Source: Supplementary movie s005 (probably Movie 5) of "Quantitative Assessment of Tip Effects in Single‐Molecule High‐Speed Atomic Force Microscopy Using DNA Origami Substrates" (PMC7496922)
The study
The authors use a cell-free assay to test whether the scanning tip of a high-speed atomic force microscope (HS-AFM) affects the binding of streptavidin protein to biotin. Triangular DNA origami carry a single biotin in the centre of each of their three sides (trapezoids) and a biotin pair at one corner of each, giving six binding sites per triangle. They lie on mica in liquid with excess streptavidin, after at least 1 h of incubation.

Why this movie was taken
It is one of a series of continuous recordings at different line rates and set point ratios. The frame timing fits 50 lines per second; the set point ratio is probably 0.7, but this is unsure (0.8 and 0.9 were also used). Single panel; false colour shows AFM topography, brighter being higher; bound streptavidin appears as small bright spots on the triangles. Field 1×1 µm, free amplitude 3.3 nm, about 10 s per frame, printed clock 10 to 604 s. Scale bar 200 nm.

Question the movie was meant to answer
Does the occupancy of the single- and paired-biotin sites change or stay the same during continuous scanning, and do the two kinds of site differ?

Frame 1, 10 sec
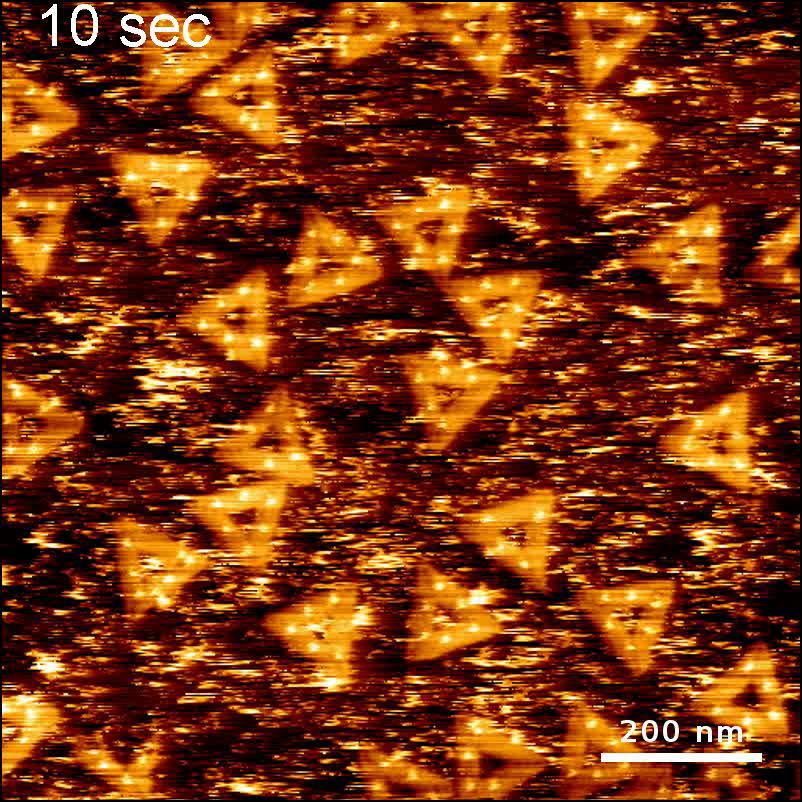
Each DNA origami triangle is a folded DNA sheet that holds biotin at six known places: one at the middle of each side and a close pair at one corner of each side. Divalent cations usually bridge such DNA to mica. Streptavidin, a tetramer with four biotin pockets, docks onto these sites from solution. The free biotin bond lasts days, but it is weaker in practice on origami: during six hours of washing, other work saw single-biotin sites fall from 82 to 58% occupied while paired sites stayed above 90% (PMC11475364). A pair can probably hold one streptavidin through two pockets, so if one bond fails the other keeps the protein in place; a single biotin has no such backup. The experiment asks whether repeated tapping by the tip strips protein from the sites or hinders rebinding, and whether singles suffer more than pairs.

The system starts heavily loaded, with five or six compact high spots on the clearest triangles. They recur at two positions: near the middle of an arm, about 27 nm from the triangle's centre, and nearer a corner, about 42 nm out. These match the single and paired sites, and roughly four fifths of both kinds look occupied. Some triangles carry the mirror-image pattern, so the DNA probably lands on either face. Between triangles the mica is covered with broken, streaky material, probably loosely adsorbed streptavidin that moves between scan lines, a nearby reservoir for rebinding.

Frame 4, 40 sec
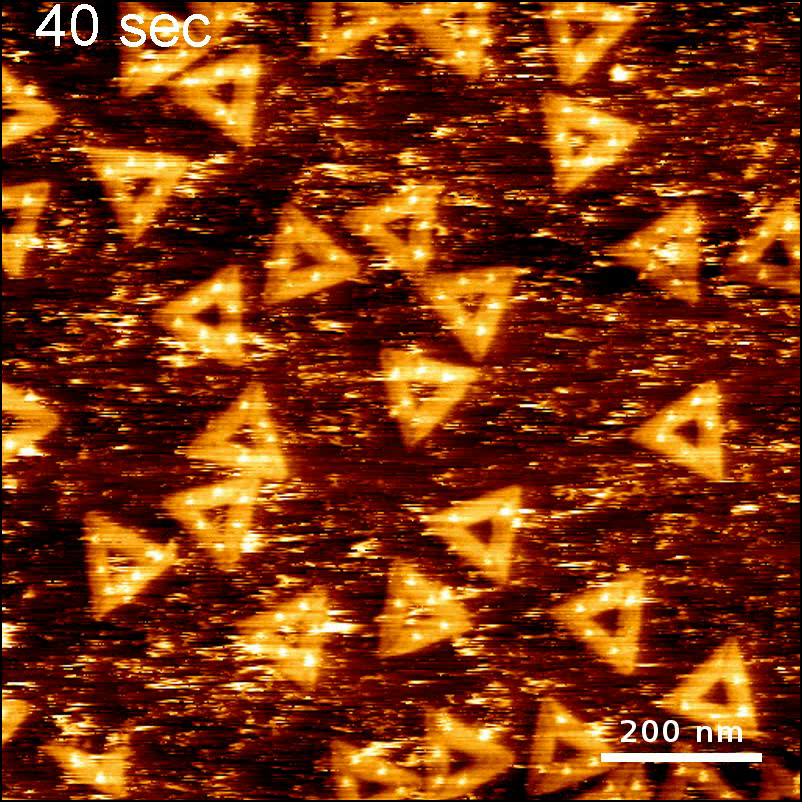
The DNA-mica contact proves secure but not rigid, while the streptavidin on the triangles largely stays put. The triangle just above the scale bar turns counterclockwise by roughly 12° between the 30 and 40 s scans without losing its shape. The isolated triangle at right swings about 10° clockwise by 20-30 s and is back by 40 s. The divalent cation bridges probably break and reform piecemeal, helped by thermal motion, the tip or both. The common sideways shift of all the triangles is instrument drift, not gliding.

Most sites of both kinds keep their spots, so the first few passes have not caused broad stripping of protein. The triangle left of centre looked poorly decorated in the streaky first scan, but it already held protein at its three mid-arm sites and one corner pair, so its later crispness is better resolution rather than filling. One of its mid-arm spots is missing at 40 s, too briefly to call a loss. The mica becomes less crowded, the bright material falling from about 6 to 4% of the bare surface, perhaps because the tip displaces weakly held protein. Singles and pairs behave alike so far.

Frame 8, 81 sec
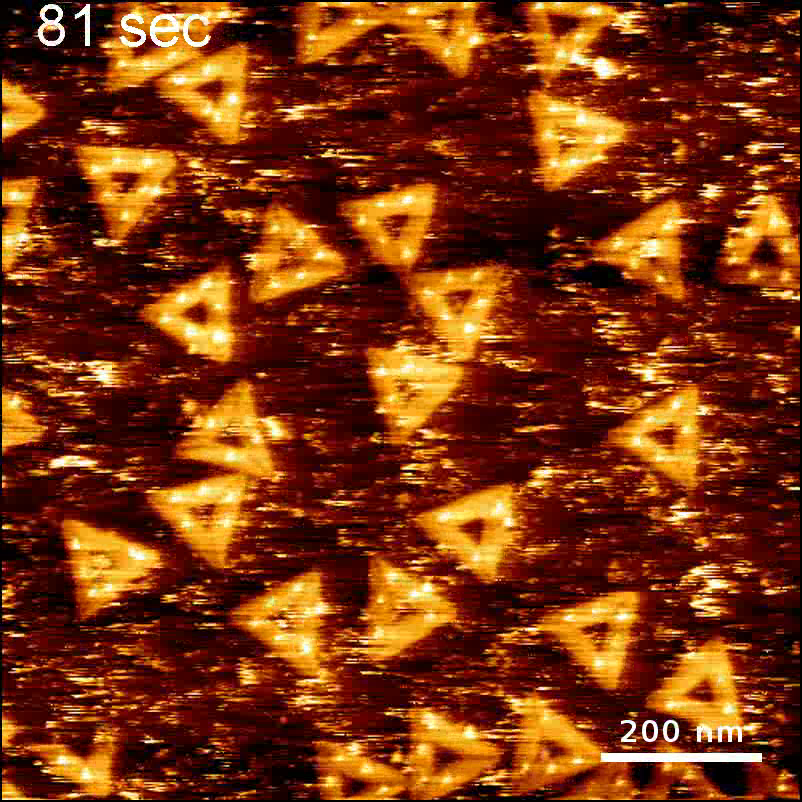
Individual streptavidin molecules now leave their sites, while the DNA beneath keeps shifting on the mica. At 51 s a mid-arm single site empties on the triangle above the scale bar and another on the triangle toward the upper right edge; both stay empty through 81 s. A mid-arm site in the upper centre follows by 71 s, and the occupied corner pair of the triangle left of centre is bare by 81 s. The corner pair on that triangle's lower neighbour is also blank from 51 to 81 s. Neighbouring spots on the same triangles remain clear, so these look like real departures rather than a blurred scan. Both kinds of site lose protein, and the movie cannot say whether the tip or spontaneous release is responsible.

The triangle above the scale bar turns a further 10° or so counterclockwise by 71 s and swings back about 15° clockwise at 81 s, its remaining spots travelling with it. Neighbours barely turn, so image distortion cannot explain this. Reversibility suggests that the cation bridges let the DNA fluctuate between nearby orientations.

The unbound pool is more mobile still: bright patches gather beside triangles around 61 s and disperse or shift within a scan or two.

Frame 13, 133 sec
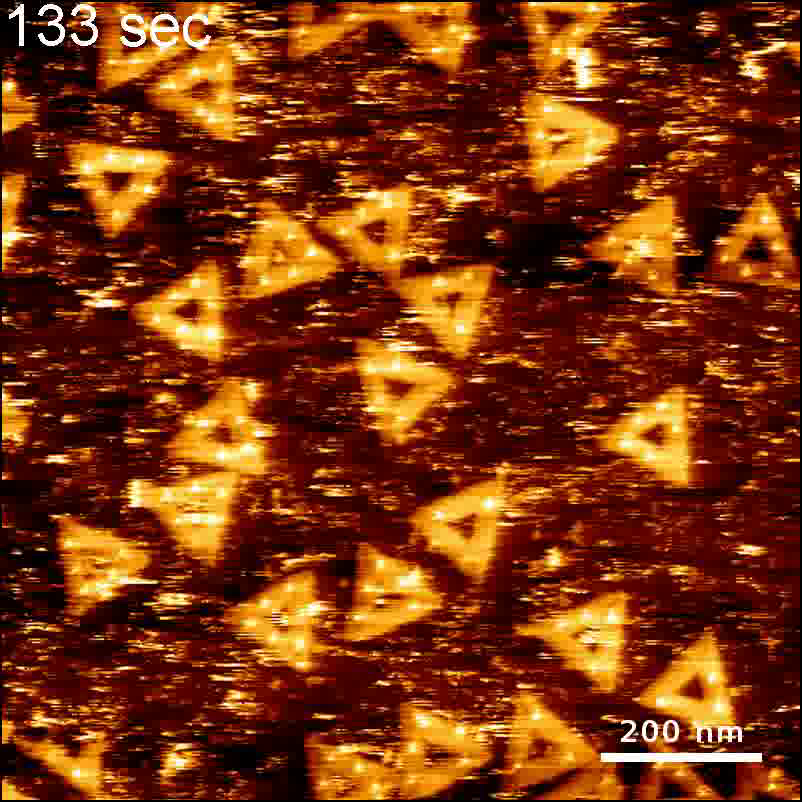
The DNA triangles keep creeping over the mica in small individual steps while most of their streptavidin stays in place. Beyond the shared drift, one triangle in the upper centre moves roughly 10 nm toward its left neighbour and turns about 10° counterclockwise. The lower-left triangle swings about 15° clockwise by 92 s and is back by 112 s. Another below centre slides roughly 15 nm with little rotation. Different directions argue against uniform dragging by the tip, although local tip pushes remain possible.

Occupancy turns over slowly at both kinds of site. The blank corner pair on the triangle lower left of centre shows a spot again from 92 s, so streptavidin has probably rebound there from the surrounding excess. A mid-arm site on the upper-right triangle fades around 92-112 s and stays empty, while the sites emptied earlier on the triangles left of centre, above the scale bar and toward the upper right edge remain so.

Loose material also exchanges around the DNA. The speckle in the opening of a central triangle clears, whereas one left of centre now has a filled opening and a high clump at one corner. That clump appears only in the latest scan, so it is not evidence of stable binding to a biotin site.

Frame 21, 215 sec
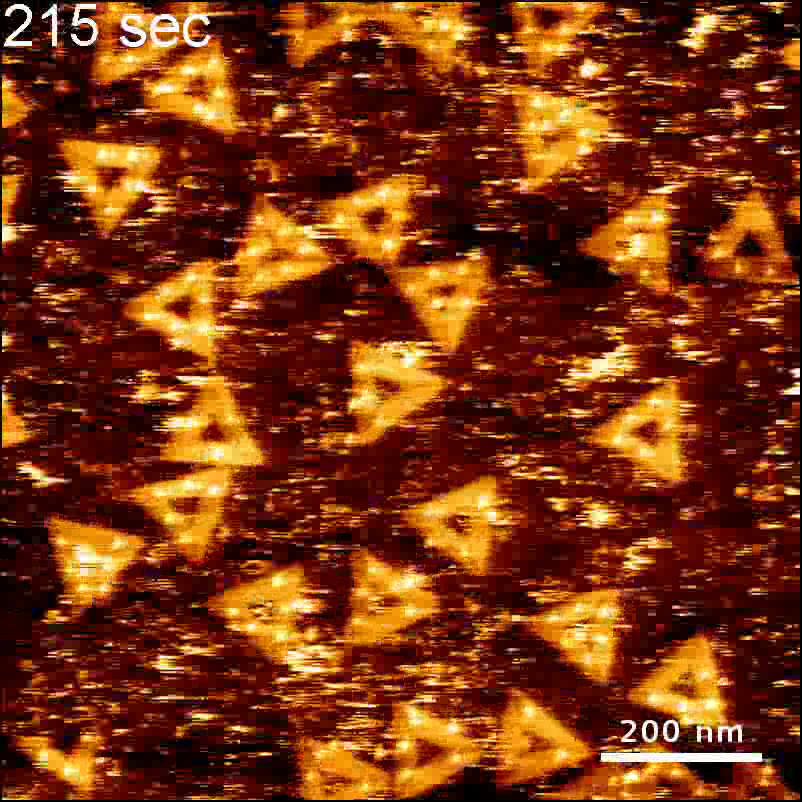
The DNA-mica contacts let go in small, partly reversible steps while most of the streptavidin stays bound to the DNA. A triangle in the lower left swings about 15° clockwise between 153 and 163 s, keeps that orientation until about 194 s and then largely turns back, with its high spots still on its arms. Its left neighbour holds still, then rotates counterclockwise by a similar amount between 184 and 204 s. The isolated triangle swings about 10° clockwise for the 153 s scan alone. Such pauses and quick turns suggest that a few cation bridges break together and re-form nearby. Thermal motion could do this, and the tip may add the push.

Protein also leaves single sites of both kinds abruptly. A mid-arm spot on the triangle lower left of centre, present at 143 s, is gone from 153 s on. A corner-pair spot on the upper-left triangle that had persisted for more than three minutes is absent at 215 s. In that latest scan spots reappear at the long-empty mid-arm sites above the scale bar and toward the upper right edge, hinting at rebinding.

The mobile pool keeps exchanging. The corner clump seen at 133 s is gone one scan later, so it was indeed loosely held, and that triangle's opening is clear by 215 s. Material now fills the opening of the neighbour that turned.

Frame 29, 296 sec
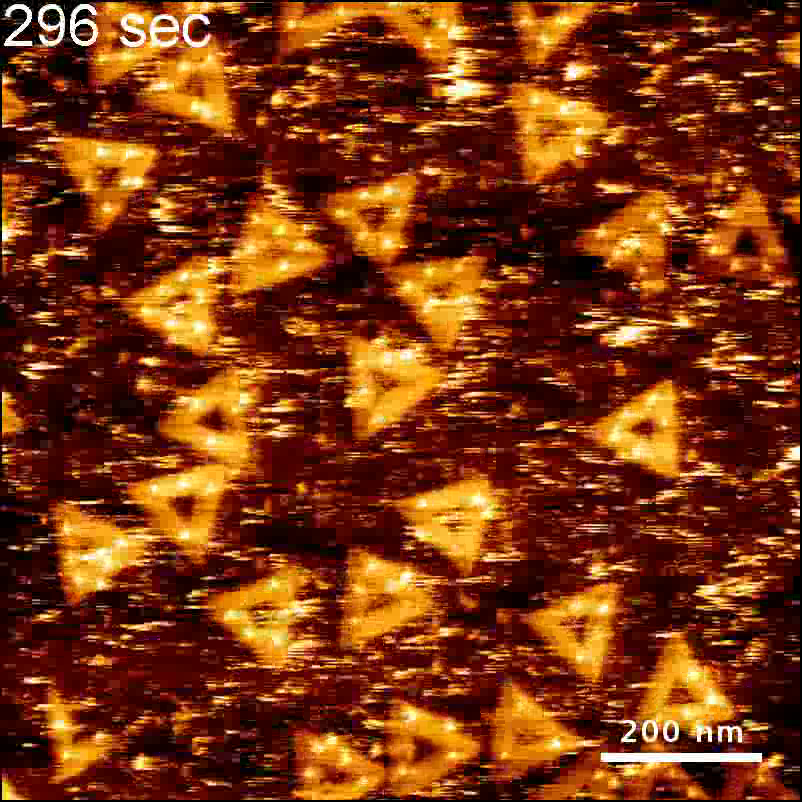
Streptavidin visits emptied sites for tens of seconds while the DNA continues to pivot. The mid-arm single site on the triangle above the scale bar, empty since 51 s, holds a spot from 215 to 245 s and is empty again by 266 s; one toward the upper right edge is filled from 215 to 235 s only. These returns fit rebinding from the excess protein followed by renewed loss. A mid-arm site in the upper centre refills by about 256 s and stays filled, whereas another, on the triangle lower left of centre, empties at 225 s and stays empty. The upper-left triangle's lost pair spot does not return, so paired biotins do not guarantee retention.

The triangle left of centre with its apex up turns about 10-15° clockwise between 276 and 296 s. Over the same scans, the triangle touching the scale bar turns about 20° counterclockwise. The lower-left triangle that turned counterclockwise earlier swings back by 225-235 s. The isolated triangle at right barely moves during this interval, so grip on mica varies locally, probably with how many cation bridges hold each triangle at once.

That triangle also helps separate bound protein from visitors: its main arm spots persist, whereas material gathers along its lower edge around 256-266 s and is gone by 286 s.

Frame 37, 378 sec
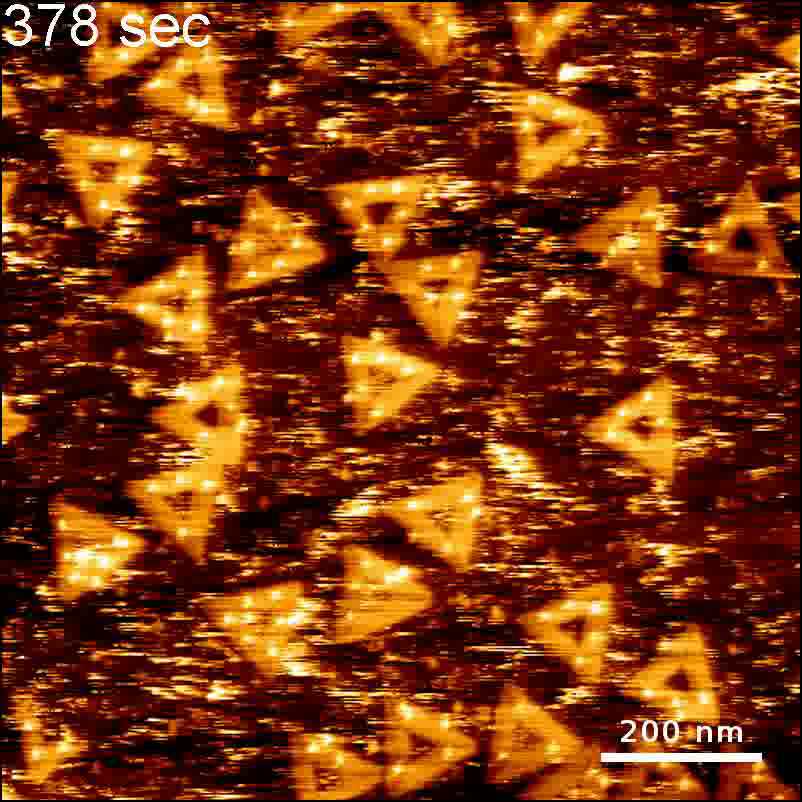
A site that had lost its protein is filled again, so rebinding competes with loss. The corner pair on the triangle left of centre, bare since 81 s, gains a spot at 327 s that is still there at 378 s. A mid-arm single site in the upper centre refills from about 337 s. The pool of excess streptavidin is the likely source. Other emptied sites, including the upper-left triangle's corner pair and mid-arm sites lower left of centre, above the scale bar and toward the upper right edge, stay empty.

The DNA-mica contacts keep letting the triangles rock. The triangle at the scale bar holds its orientation until about 327 s, turns about 20° clockwise by 348 s and stays there, roughly undoing its earlier counterclockwise turn. A triangle in the upper centre turns about 10° clockwise by 317 s and shifts roughly 10 nm away from its left neighbour. Both keep spots on their arms, so a biotin bond can outlast the rearrangement of the cation bridges below.

Two triangles left of centre now meet at their corners. Simple crowding explains this, although a streptavidin bridging biotins on both cannot be excluded.

The loose pool still comes and goes: the upper-right triangle's filled opening is clear by 348 s, while a dense patch beside the isolated triangle appears only in the latest scan.

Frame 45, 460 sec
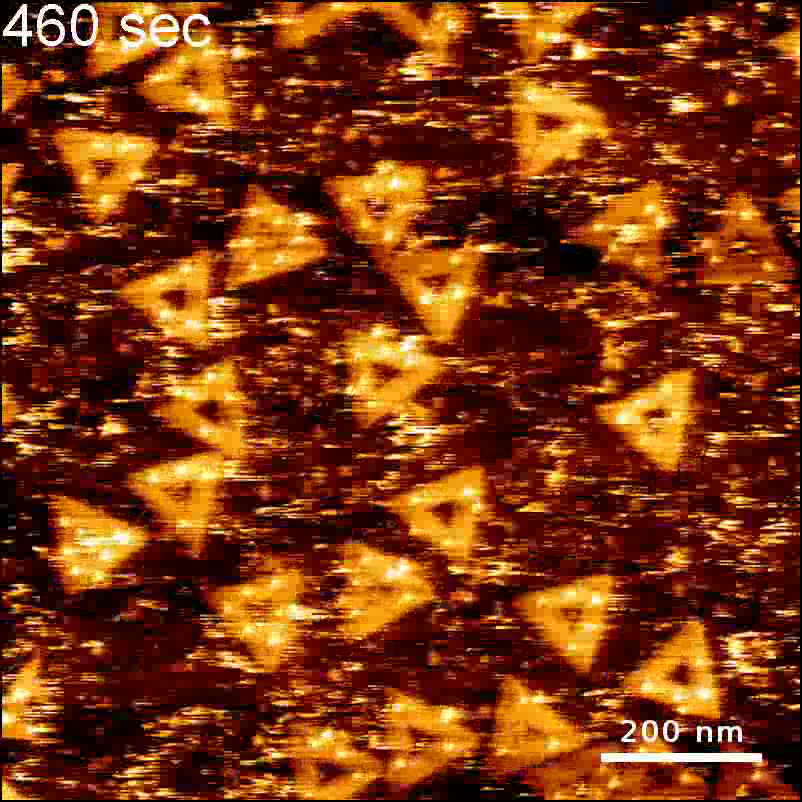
Streptavidin keeps leaving individual sites, and one triangle that had been still for minutes moves. The upper-right triangle loses a second mid-arm spot by 399 s and its third by 430 s, leaving its single sites empty while protein remains at its corner pairs. The triangle upper left of centre loses a mid-arm spot by 430 s after a brief disappearance around 389-399 s, and one of its corner-pair spots is missing in the latest scan. The corner pair that refilled on the apex-up triangle left of centre stays occupied. Singles lead the clear losses here, but too few sites change to establish a difference.

The isolated triangle at right keeps its orientation until about 450 s, then turns roughly 10° clockwise and shifts about 15 nm by 460 s, much more than its neighbours drift. It had swung briefly before, so its stillness was a long pause, not permanent anchorage. Probably enough cation bridges released together for thermal motion or the tip to move it.

Loose protein keeps exchanging. The dense patch beside this triangle is gone by 389 s, and another beside an upper-centre triangle around 409 s is equally brief. The opening of the triangle just right of centre clears by 430 s, whereas that of the right-edge triangle fills by 450 s. High material covers one corner of the central triangle at 450 and 460 s, too recent to call stable binding.

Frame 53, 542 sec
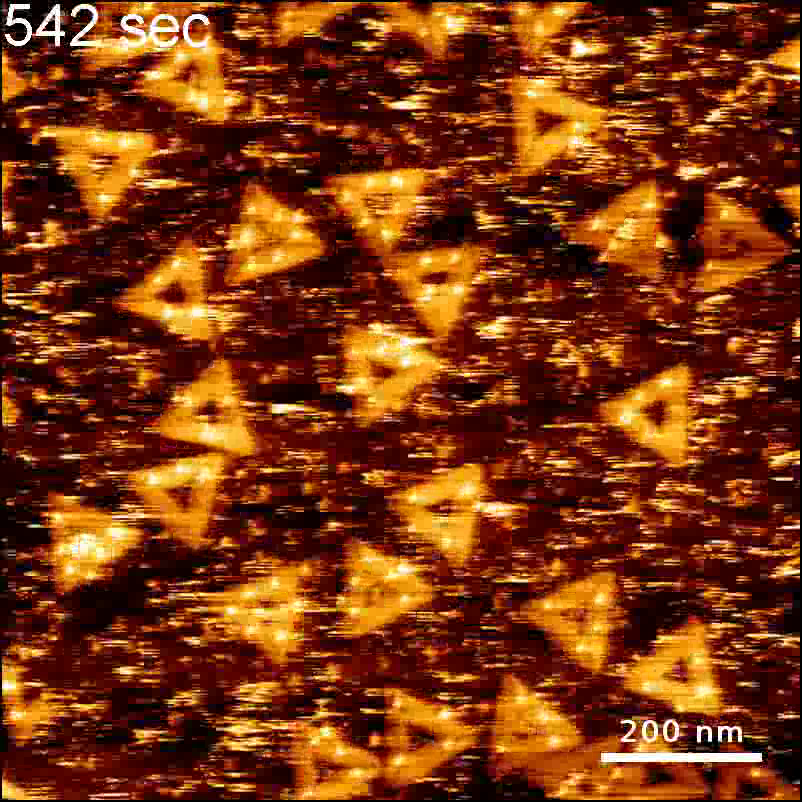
Several sites that had held protein for minutes lose it, at both singles and pairs. The refilled corner pair on the apex-up triangle left of centre is bare again at 471 s, its second loss. Its lower neighbour loses a corner-pair spot at 491 s, and the triangle above the scale bar loses a mid-arm spot over 481-491 s. The upper-left triangle loses a mid-arm spot at 512 s, and an upper-centre triangle loses one in the latest scan. None of the earlier three returns by 542 s. Paired biotins therefore do not hold streptavidin without fail here, though the cause of release is not shown. The isolated triangle's right-arm mid-site still shows its spot to 512 s and then looks faint; the corner below it never clearly held one, so its smoothness there is not new loss.

The DNA-mica contacts also release. The right-edge triangle starts turning counterclockwise by 471 s and completes about 30° by roughly 501 s. The isolated triangle turns back by 491 s, largely undoing its recent turn, and those left of centre and above the scale bar turn about 5-10° the same way. This shared direction makes a tip contribution more plausible, but many neighbours barely turn, so local cation bridging must still decide which DNA moves.

The clump on the central triangle's corner redistributes along its upper side, whereas the lower-left triangle's opening remains filled, perhaps with trapped protein.

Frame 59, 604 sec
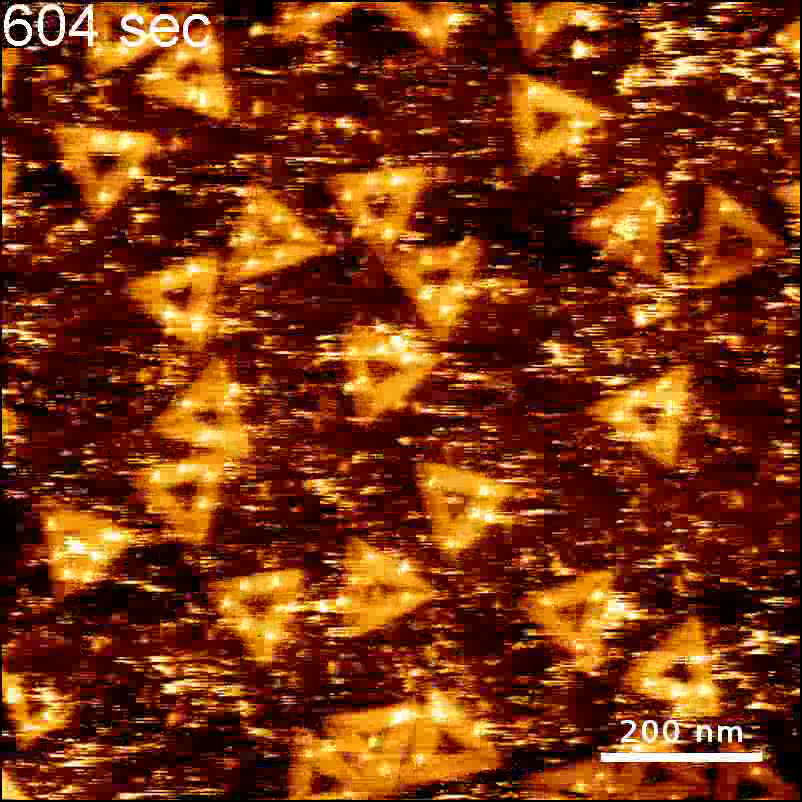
The DNA-mica contacts now fail far enough for whole triangles to relocate, the largest moves in the recording. At 563 s the triangle just right of centre appears as a compact, tall clump; by 573 s it lies open and flat again, turned about 30° and displaced about 25 nm, still carrying spots. It was probably partly peeled up or crumpled, by the tip or by thermal detachment, before cation bridges re-formed. Already by that 563 s scan, a triangle at the lower edge has jumped roughly 100 nm or more since 552 s and packs with its neighbours into a three-triangle cluster that lasts to 604 s. Edge contact between DNA sheets or bridging streptavidin could hold them together.

Protein still exchanges. A mid-arm site on the triangle lower left of centre, empty since 153 s, holds a spot from 552 s to the end. The isolated triangle's right-arm spot is missing at 552 s but back at 563 s; a clump at its corner at 583 s is gone one scan later.

After ten minutes most sites remain occupied, but fewer than at the start. On 14 well-resolved triangles, occupied singles fall from 37 to 28 of 42 and pairs from 35 to 29 of 42, comparing the first 80 s with the last two minutes. Singles seem to lose slightly more, but the difference is within the spread between triangles.

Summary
Each DNA origami triangle lies flat on mica, probably held by many weak cation bridges, and carries streptavidin at single biotins near the middle of its arms and at biotin pairs nearer its corners. At the start about four fifths of both kinds of site are occupied. Two processes then run side by side. The DNA shifts on the mica: individual triangles rock by 10-30°, often pausing and turning back, with their spots travelling along. The isolated triangle at right swings briefly at 20-30 and 153 s, is still until about 450 s, then turns. The right-edge triangle turns about 30° between 471 and 501 s. At 563 s one triangle right of centre is a clump that reopens reoriented by 573 s, and another at the lower edge has jumped about 100 nm or more into a three-triangle cluster. Meanwhile, streptavidin leaves individual sites abruptly and sometimes returns. Between triangles, a mobile pool, probably loosely held streptavidin, comes and goes throughout and could refill emptied sites.

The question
Occupancy does not stay constant: it declines modestly. On 14 well-resolved triangles, occupied singles fall from 37 to 28 of 42 and pairs from 35 to 29 of 42 between the first 80 s and the last two minutes. Part of the early fall may be lost image contrast, but many losses are single steps at one site while other spots on the triangle stay clear. For example, mid-arm spots vanish on the triangle above the scale bar at 481-491 s and on the upper-right triangle at about 399 and 430 s, and a corner-pair spot vanishes on the upper-left triangle at 215 s.

Singles appear to lose slightly more than pairs, but the difference is not resolved with this many sites. The movie also cannot say whether the tip caused the losses. Other HS-AFM work on origami attributes losses of about 40% at single-biotin sites, but no more than about 10% at paired ones, to tip stress (PMC11475364). Unscanned areas and other scan settings are needed as comparison.

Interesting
1. Sites empty and refill. The corner pair on the triangle left of centre is occupied until about 61 s, bare from 81 s, filled again from 327 to 460 s and then bare. A mid-arm site above the scale bar is empty from 51 s except for 215-245 s. I am confident of these steps, but ten seconds per scan hides faster exchange, so a steady spot need not be one molecule: other work reports single-biotin dwell times under a second (PMC11475364). Faster scans, or washing out free streptavidin, would separate retention from replacement.

2. Triangles pivot in steps, with long pauses and returns. This could mean that cation bridges break and re-form in groups. I am confident of the motion but not its cause: opposite turns favour thermal motion, while shared counterclockwise turns at 471-501 s favour some tip contribution. Varying divalent cation concentration, tapping force and scan direction would separate these.

3. The lower-edge triangles stay clustered from 563 to 604 s. Streptavidin could bridge biotins on different triangles, but DNA edge contact or chance packing is equally possible. Clustering should fall with biotin-free origami or biotin-blocked streptavidin if bridging matters.

